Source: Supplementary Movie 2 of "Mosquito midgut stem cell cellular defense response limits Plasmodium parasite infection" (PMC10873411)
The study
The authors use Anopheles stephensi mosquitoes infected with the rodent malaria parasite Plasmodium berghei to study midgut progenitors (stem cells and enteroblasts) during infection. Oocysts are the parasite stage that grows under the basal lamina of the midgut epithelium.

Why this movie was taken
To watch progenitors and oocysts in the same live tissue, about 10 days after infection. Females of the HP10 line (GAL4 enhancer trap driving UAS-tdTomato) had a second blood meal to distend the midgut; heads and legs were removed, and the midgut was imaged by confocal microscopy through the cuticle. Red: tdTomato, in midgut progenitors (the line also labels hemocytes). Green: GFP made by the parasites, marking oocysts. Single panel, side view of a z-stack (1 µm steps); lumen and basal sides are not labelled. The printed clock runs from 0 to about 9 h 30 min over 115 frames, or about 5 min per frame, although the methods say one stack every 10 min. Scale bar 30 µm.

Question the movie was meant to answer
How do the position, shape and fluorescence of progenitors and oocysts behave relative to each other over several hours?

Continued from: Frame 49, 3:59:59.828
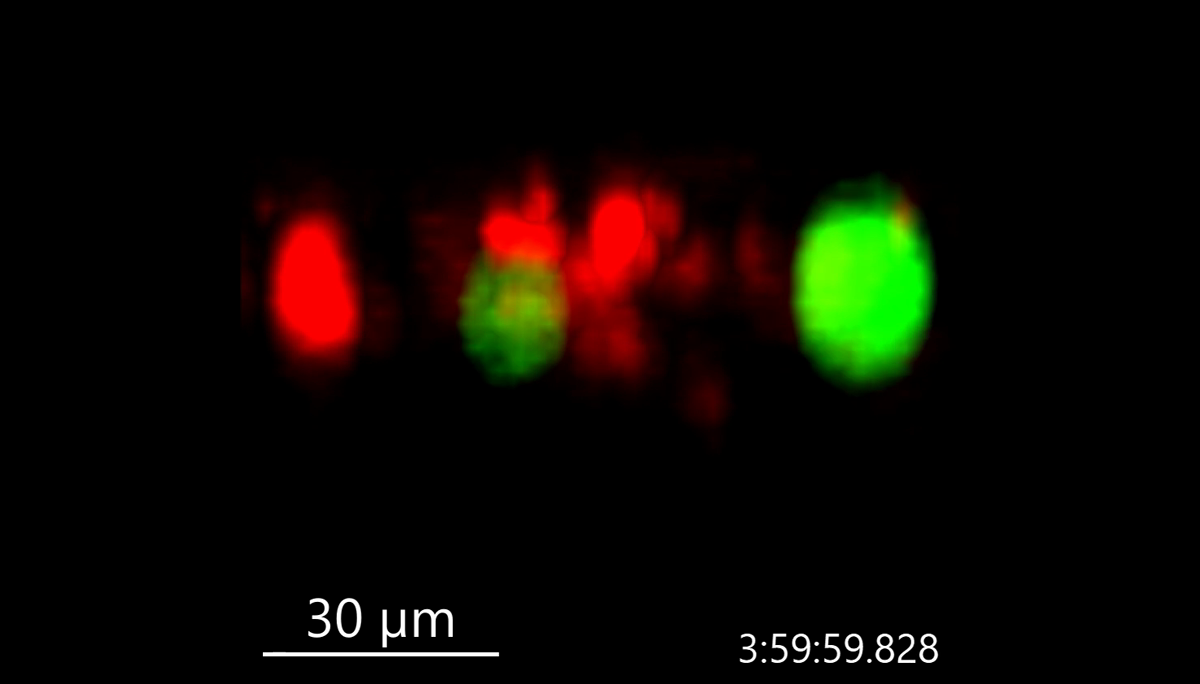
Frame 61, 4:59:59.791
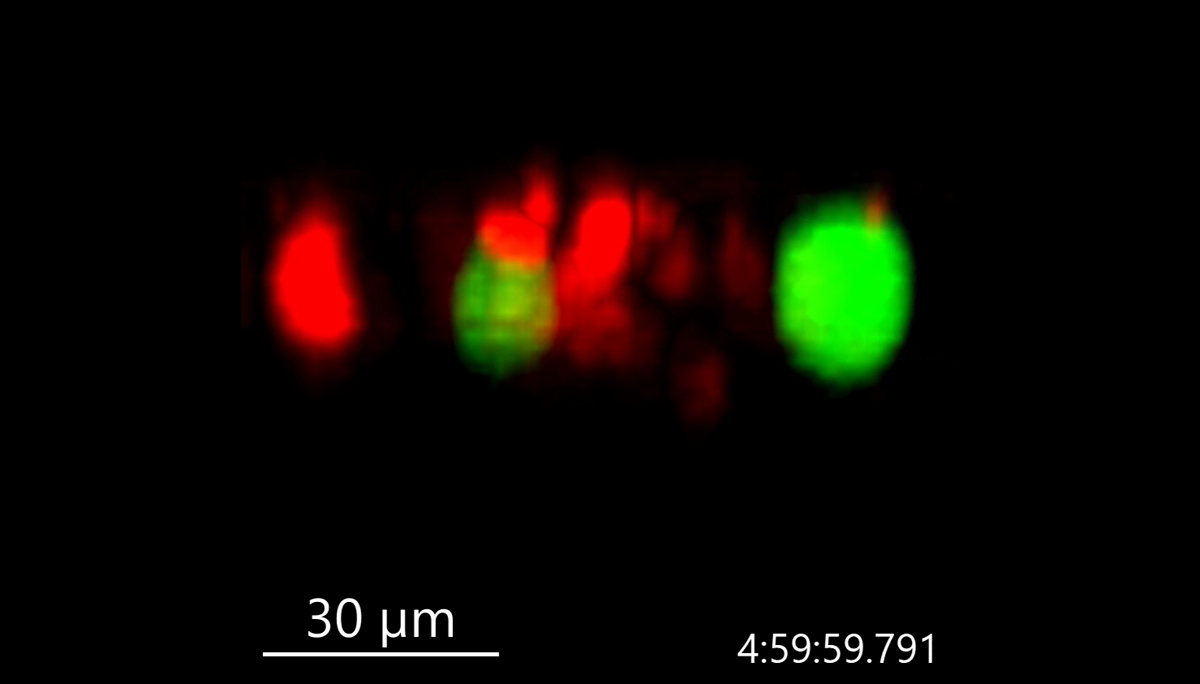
The gut wall near the larger oocyst has reversed its drift and is again closing on the cluster. That oocyst first moved more than 2 µm farther away, peaking at 4:15, then returned by about 4 µm by 4:30 and nearly stopped. This back-and-forth within half an hour fits changing muscle tone better than steady stretch. The tdTomato-positive spot at its edge followed both movements, so it may be a cell process attached there.

The progenitor-like cell capping the smaller oocyst is partly rounding up again. Mostly after 4:40 it narrowed from nearly 11 to 9 µm and thickened slightly, as the pair shifted about 1 µm. From above it also becomes more compact, yet its contact with the rim remains nearly 9 µm long, which supports reversible shape change with firm contact over progressive spreading. The knob stayed put as the cap moved away from it, favouring a separate cell over a lobe.

The smaller oocyst's GFP brightened somewhat without growth, again arguing against lysis. From above, tdTomato stays confined to the contact edge, so there is no evidence of uptake into the oocyst.

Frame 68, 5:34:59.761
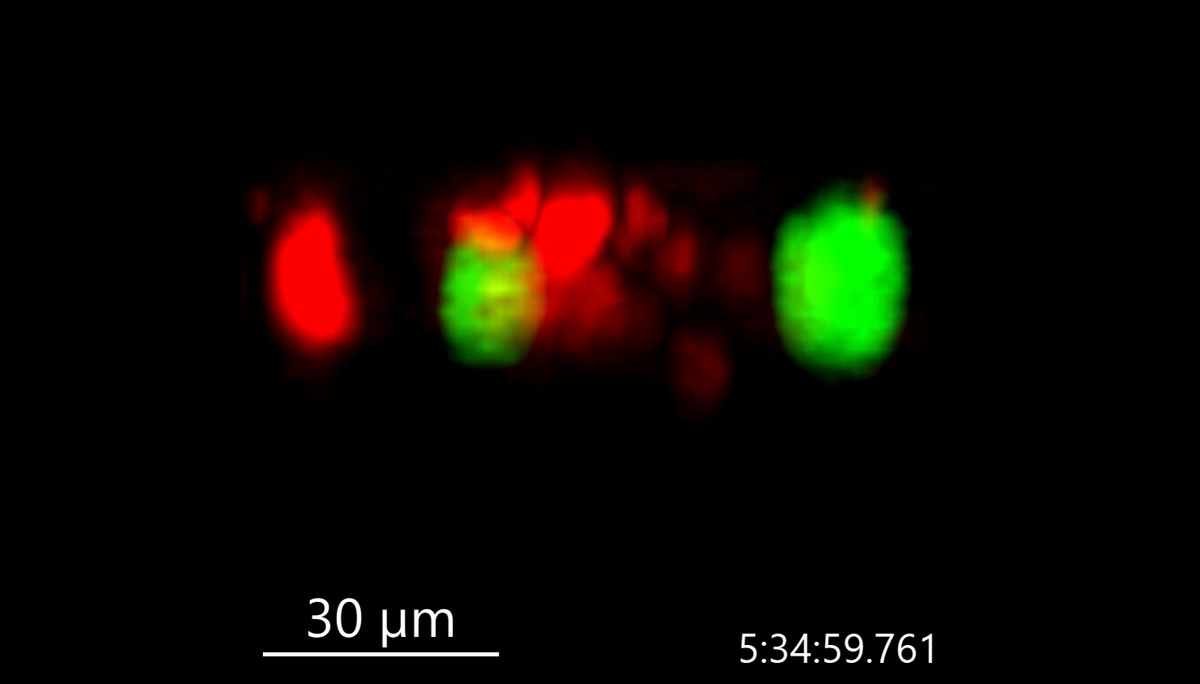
The smaller oocyst, its cap and the neighbouring progenitor-like cells are shifting together along the gut wall, and the oocyst is brightening. In side view a bright tdTomato-positive cell seems to crowd in: it broadened from about 8 to 10 µm and its near edge advanced more than 4 µm, mostly before 5:25. The companion top view shows that this cell belongs to a cluster lying 7–9 µm from the oocyst's edge, which came no closer. Its advance is a shift and reshaping beside the oocyst, in line with it but not against it. The cap and knob slid 2–3 µm and the oocyst about 2 µm the same way, while the isolated cell and larger oocyst barely moved sideways, so local tissue movement fits better than whole-gut movement.

The cap alone remains in contact, over about 8 µm of rim, and a thin tdTomato-positive bridge joins it to the cluster. GFP overlaps more of it in side view, so the oocyst may be pushing beneath it; transfer of parasite GFP into the cell is possible but unproven. Diffuse tdTomato from neighbouring tissue now projects across the oocyst's cluster-facing half.

The smaller oocyst's GFP rose by about 30% without growth as it moved another 1.5 µm up the imaging axis, so less attenuation explains this more readily than new synthesis. Lysis still looks unlikely.

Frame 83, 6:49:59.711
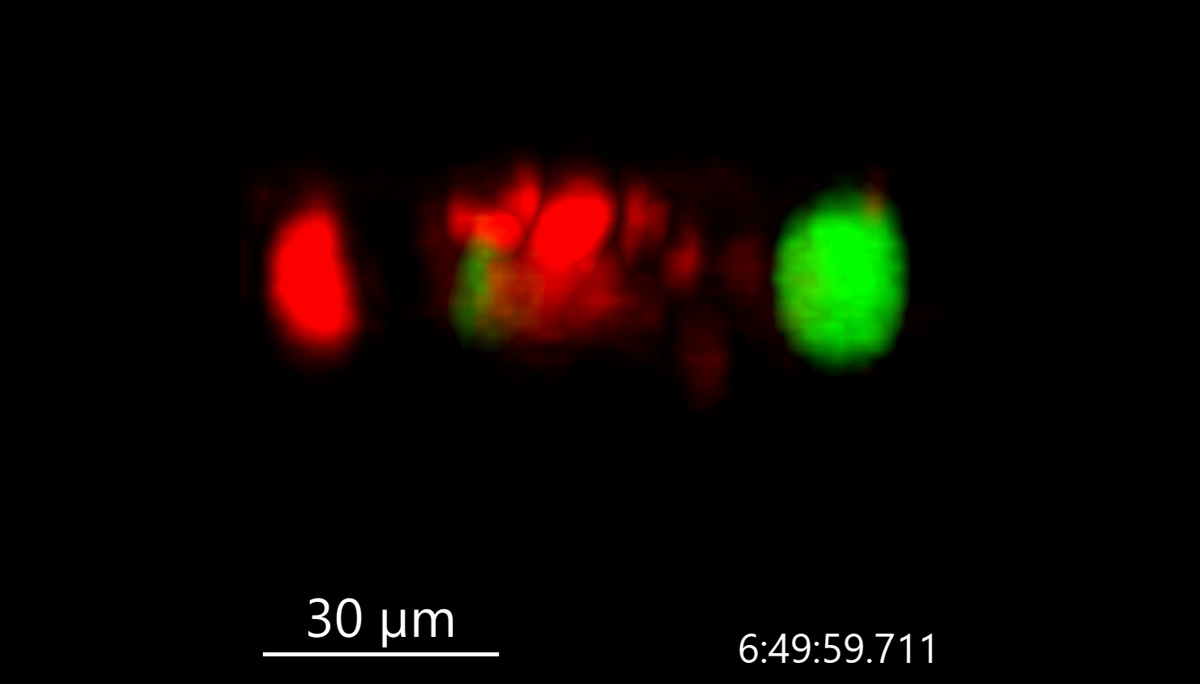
The smaller oocyst is losing its integrity, or at least its GFP, abruptly and from one side. Its GFP climbed to its highest value at 6:15, a fifth brighter than five minutes before, then lost nearly a third by 6:20, half by 6:30 and four fifths by 6:50. The first step was lopsided: the half facing the cluster lost about 45% in five minutes, the other about 20%. By 6:50 a dim strip about 5 µm wide remains on the far side, with a faint outline still nearly 12 µm across, so this looks like emptying more than shrinkage.

The companion top view shows the loss in the same oocyst, still in place. There GFP withdraws first from the rim under the capping cell and the adjoining flank, its edge retreating about 3 µm. Neighbouring cells and the larger oocyst barely change. Displacement, rotation and general bleaching therefore explain this poorly; a breach letting GFP escape and dilute, or quenching inside a dying parasite, fits better. The contact site fits an attack by the cap, but no frame shows its mechanism.

The tdTomato seen across the depleted half did not brighten: it was already there and is unmasked as GFP fades. From above, no tdTomato enters the oocyst, and no neighbour visibly gains GFP, so engulfment is not seen.

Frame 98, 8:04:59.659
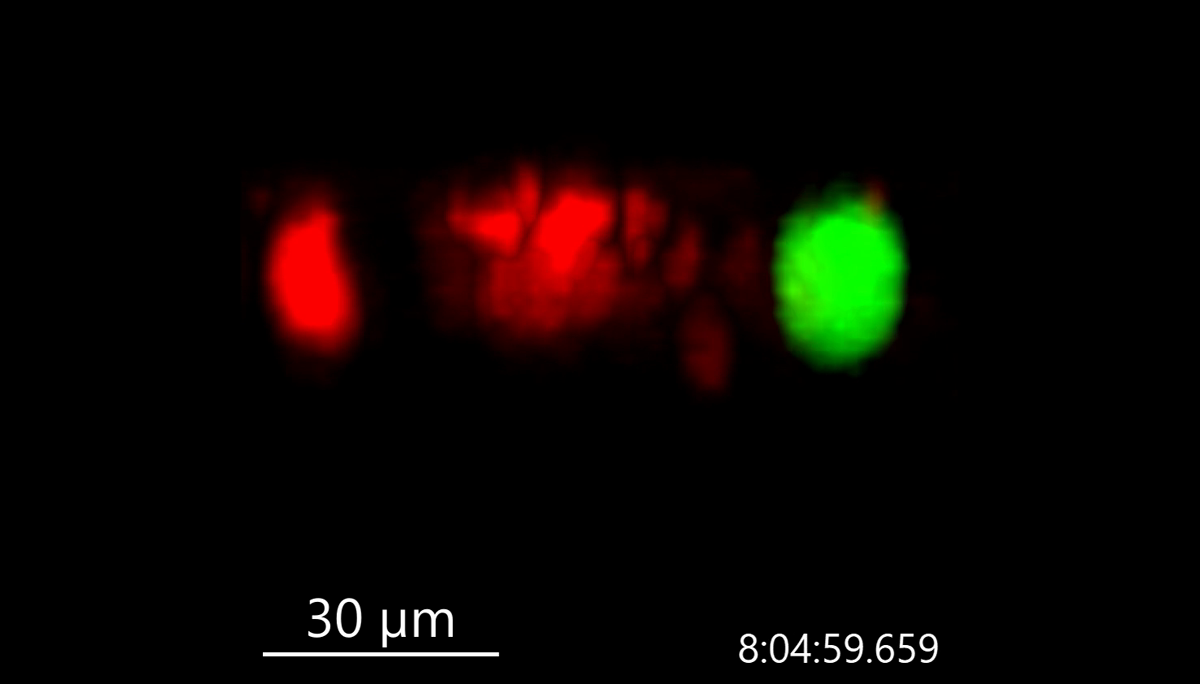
The smaller oocyst has almost certainly been destroyed or emptied in place. Its remaining GFP strip narrowed from about 5 to 2 µm, shortening and dimming nearly in place, and was gone from this view by 7:40, with no return by 8:05. The companion top view shows the same patchy remnant fading without moving, to a few percent of its 6:50 level, so the oocyst was not carried out of view. The faint outline is lost too, so emptying has gone beyond a partly depleted shell.

Host cells have not visibly moved into the space. The diffuse tdTomato in line with the old oocyst kept its strength or weakened slightly as GFP vanished, which means it was unmasked, and from above the site itself is free of tdTomato apart from the cap at its edge. The cap's concave underside became wedge-shaped, as if no longer moulded around a firm body. Its oocyst-facing edge did not advance, and its brightest part shrank by about a third, mostly after 7:15.

The larger oocyst and isolated cell hardly changed, arguing against bleaching or whole-tissue failure. No neighbour visibly gained GFP, so the parasite's contents were probably diluted, degraded or quenched, and phagocytosis is not shown.

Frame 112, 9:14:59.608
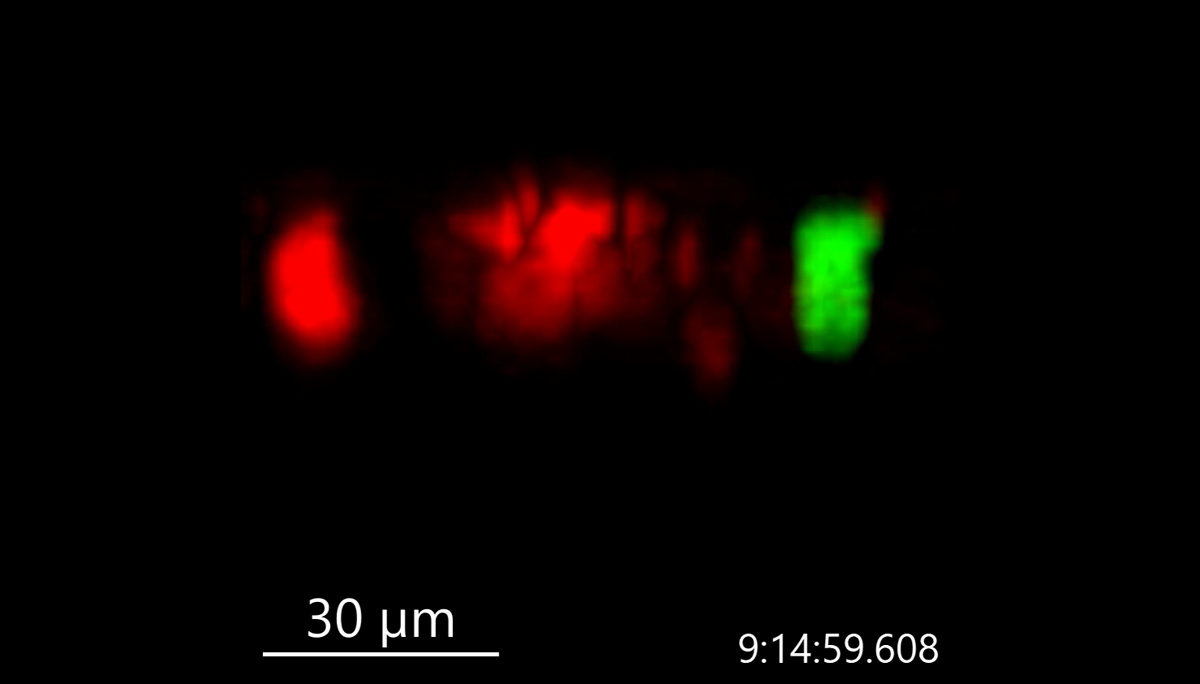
The larger oocyst is now collapsing too, about half an hour after the smaller one's GFP vanished. It narrowed from nearly 17 to 12 µm between 8:05 and 8:15 and its body settled near 10 µm by 8:30, at first with almost no loss of height, which then fell to about 15% below its start. Its GFP looked brighter while it narrowed, as if concentrated, then declined steadily to about half of its 8:05 total. Deflation or compression followed by GFP loss fits this better than drift or bleaching. In another movie of this study, at 14 days, an oocyst between tdTomato-positive cells also narrowed by about 30% while keeping its height and brightness, and then faded, while two neighbours stayed bright for 12 hours.

Its far side receded most, but a small GFP lobe remains by the tdTomato-positive spot, suggesting a process tethered there. No GFP appears outside, so sporozoite release isn't shown.

The smaller oocyst's site stays without GFP, and the cell that capped it is shrinking and dimming more than the neighbouring cluster, perhaps rounding away or dying. The larger oocyst has only that faint spot in contact and no bright cluster, so a bulky cap may not be required for collapse, and deterioration of the specimen could contribute.

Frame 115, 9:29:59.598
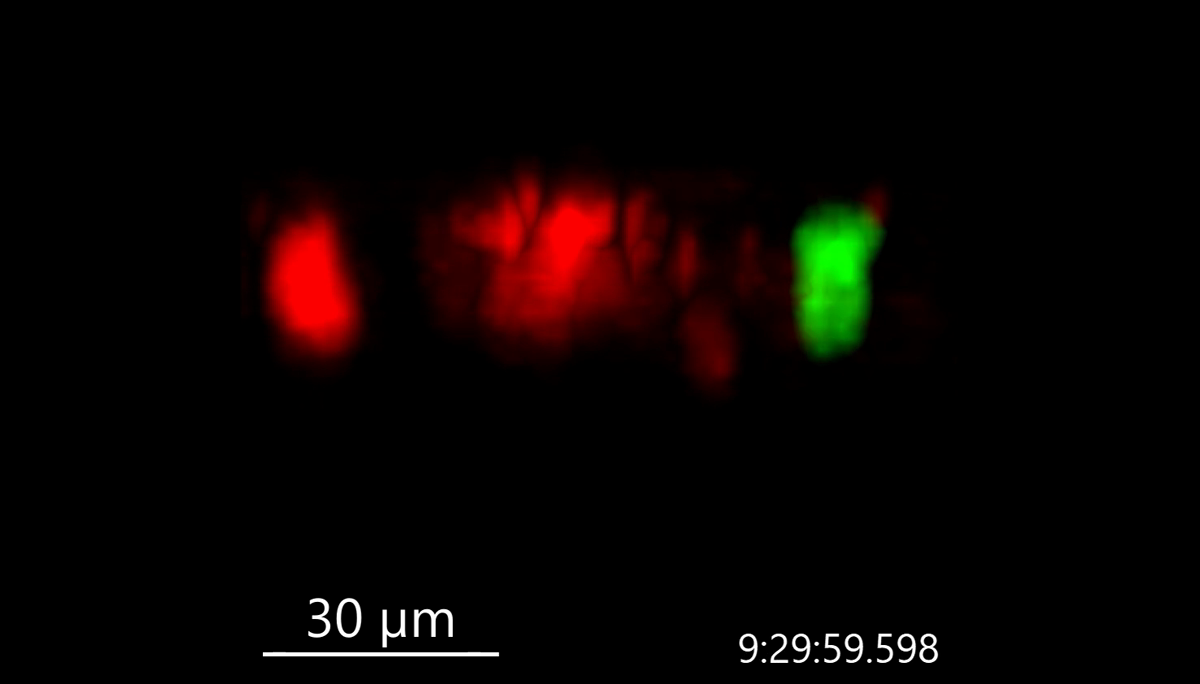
The larger oocyst keeps its collapsed shape but is still losing GFP, so its decline has slowed without stopping. Its total GFP dropped by about a tenth in these 15 minutes, the same rate as over the preceding half hour, and now stands below half of what it was at 8:05. Its body is slightly narrower than before, near 8–9 µm, its height is almost unchanged, and the lobe by the tdTomato-positive spot persists. GFP is weakest and most uneven toward the end away from that spot. GFP was nearly flat for more than an hour before the narrowing, so bleaching alone would not start so late; leakage or quenching in a damaged parasite fits better, although it has not followed the smaller oocyst to complete loss.

The smaller oocyst's site has stayed without GFP in this view for nearly two hours, while neighbouring host cells have barely moved, so the loss is lasting. The companion top view retains only a speck of GFP there and shows no tdTomato-positive cell filling the space; the former cap stays at its edge, smaller and dimmer. Diffuse tdTomato in side view comes from tissue in line with the site. No GFP is visible inside host cells, so the movie leaves the cause of loss and the fate of the contents unresolved.

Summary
Midgut stem cells and enteroblasts replace enterocytes from the base of the epithelium, where oocysts also grow beneath the basal lamina, so the two can be neighbours. This side view superimposes cells at different distances; the companion top view of the smaller oocyst shows one tdTomato-positive cell, probably a progenitor, at its rim and the rest of the cluster several micrometres away. Early on, the gut wall shifted and stretched, carrying oocysts and host cells together (0:00–0:20). The contacting cell then slid around the rim, flattened into a cap and partly rounded up, keeping contact (0:20–5:00). The oocyst's GFP halved by 2:10 and recovered from about 3:00, in step with its movement along the imaging axis, so changing attenuation probably explains the dip. Its GFP peaked at 6:15, lost nearly a third within five minutes from one side, and was gone from this view by 7:40, in place. The cap then shrank and dimmed. The larger oocyst, with no bright cluster touching it, narrowed abruptly at 8:05–8:15 and went on to lose more than half of its GFP by 9:30.

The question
The movie answers this partly. One progenitor-like cell stayed against the smaller oocyst and repeatedly changed shape (0:54:59, 3:34:59) before the GFP was lost. At 6:49:59 the GFP is a strip on the side away from the cluster, and from above it has withdrawn first from the rim under the cap; at 9:29:59 it is absent. The sequence and sidedness associate contact with loss but don't show cause. The bright cell that seems to crowd in by 5:25 lies 7–9 µm from the oocyst, and the diffuse tdTomato over the site was there before the loss and did not increase, so neither is evidence of engulfment. No host cell visibly gained GFP, and progenitors aren't distinguished from hemocytes. The larger oocyst's collapse without a cap points to another cause or to specimen deterioration. The second blood meal is one candidate: in *An. gambiae* an additional meal damages the basal lamina and exposes immature *P. berghei* oocysts to complement [PMC8546690].

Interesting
First, the smaller oocyst brightened by a fifth in five minutes and then lost GFP in a sudden, one-sided step. This could mean a local breach of its wall near the cap (high confidence in the pattern, since two views agree; low in the mechanism). A capsule or membrane marker plus a second, pH-insensitive parasite dye, imaged faster in full 3D, would test it.

Second, the larger oocyst narrowed by about 40% within roughly 25 minutes, mostly in ten, before losing height or much GFP, and then faded steadily. An oocyst in the study's 14-day side view narrowed and faded in the same order over hours, beside tdTomato-positive cells and between two oocysts that stayed bright. Fluid loss or compression may precede GFP loss in dying oocysts (high confidence in the narrowing, low in the cause). Full-stack volumes, a viability dye and controls without progenitor contact would help.

Third, the capping cell slid around the rim, flattened and rounded while keeping contact, and shrank and dimmed after the oocyst was lost. It could be an enteroblast probing or attacking the parasite, a hemocyte, or a compliant cell being pressed (moderate confidence in the behaviour, low in its meaning). Membrane-tagged reporters, separate progenitor and hemocyte markers, and ablation of the contacting cell would distinguish these.

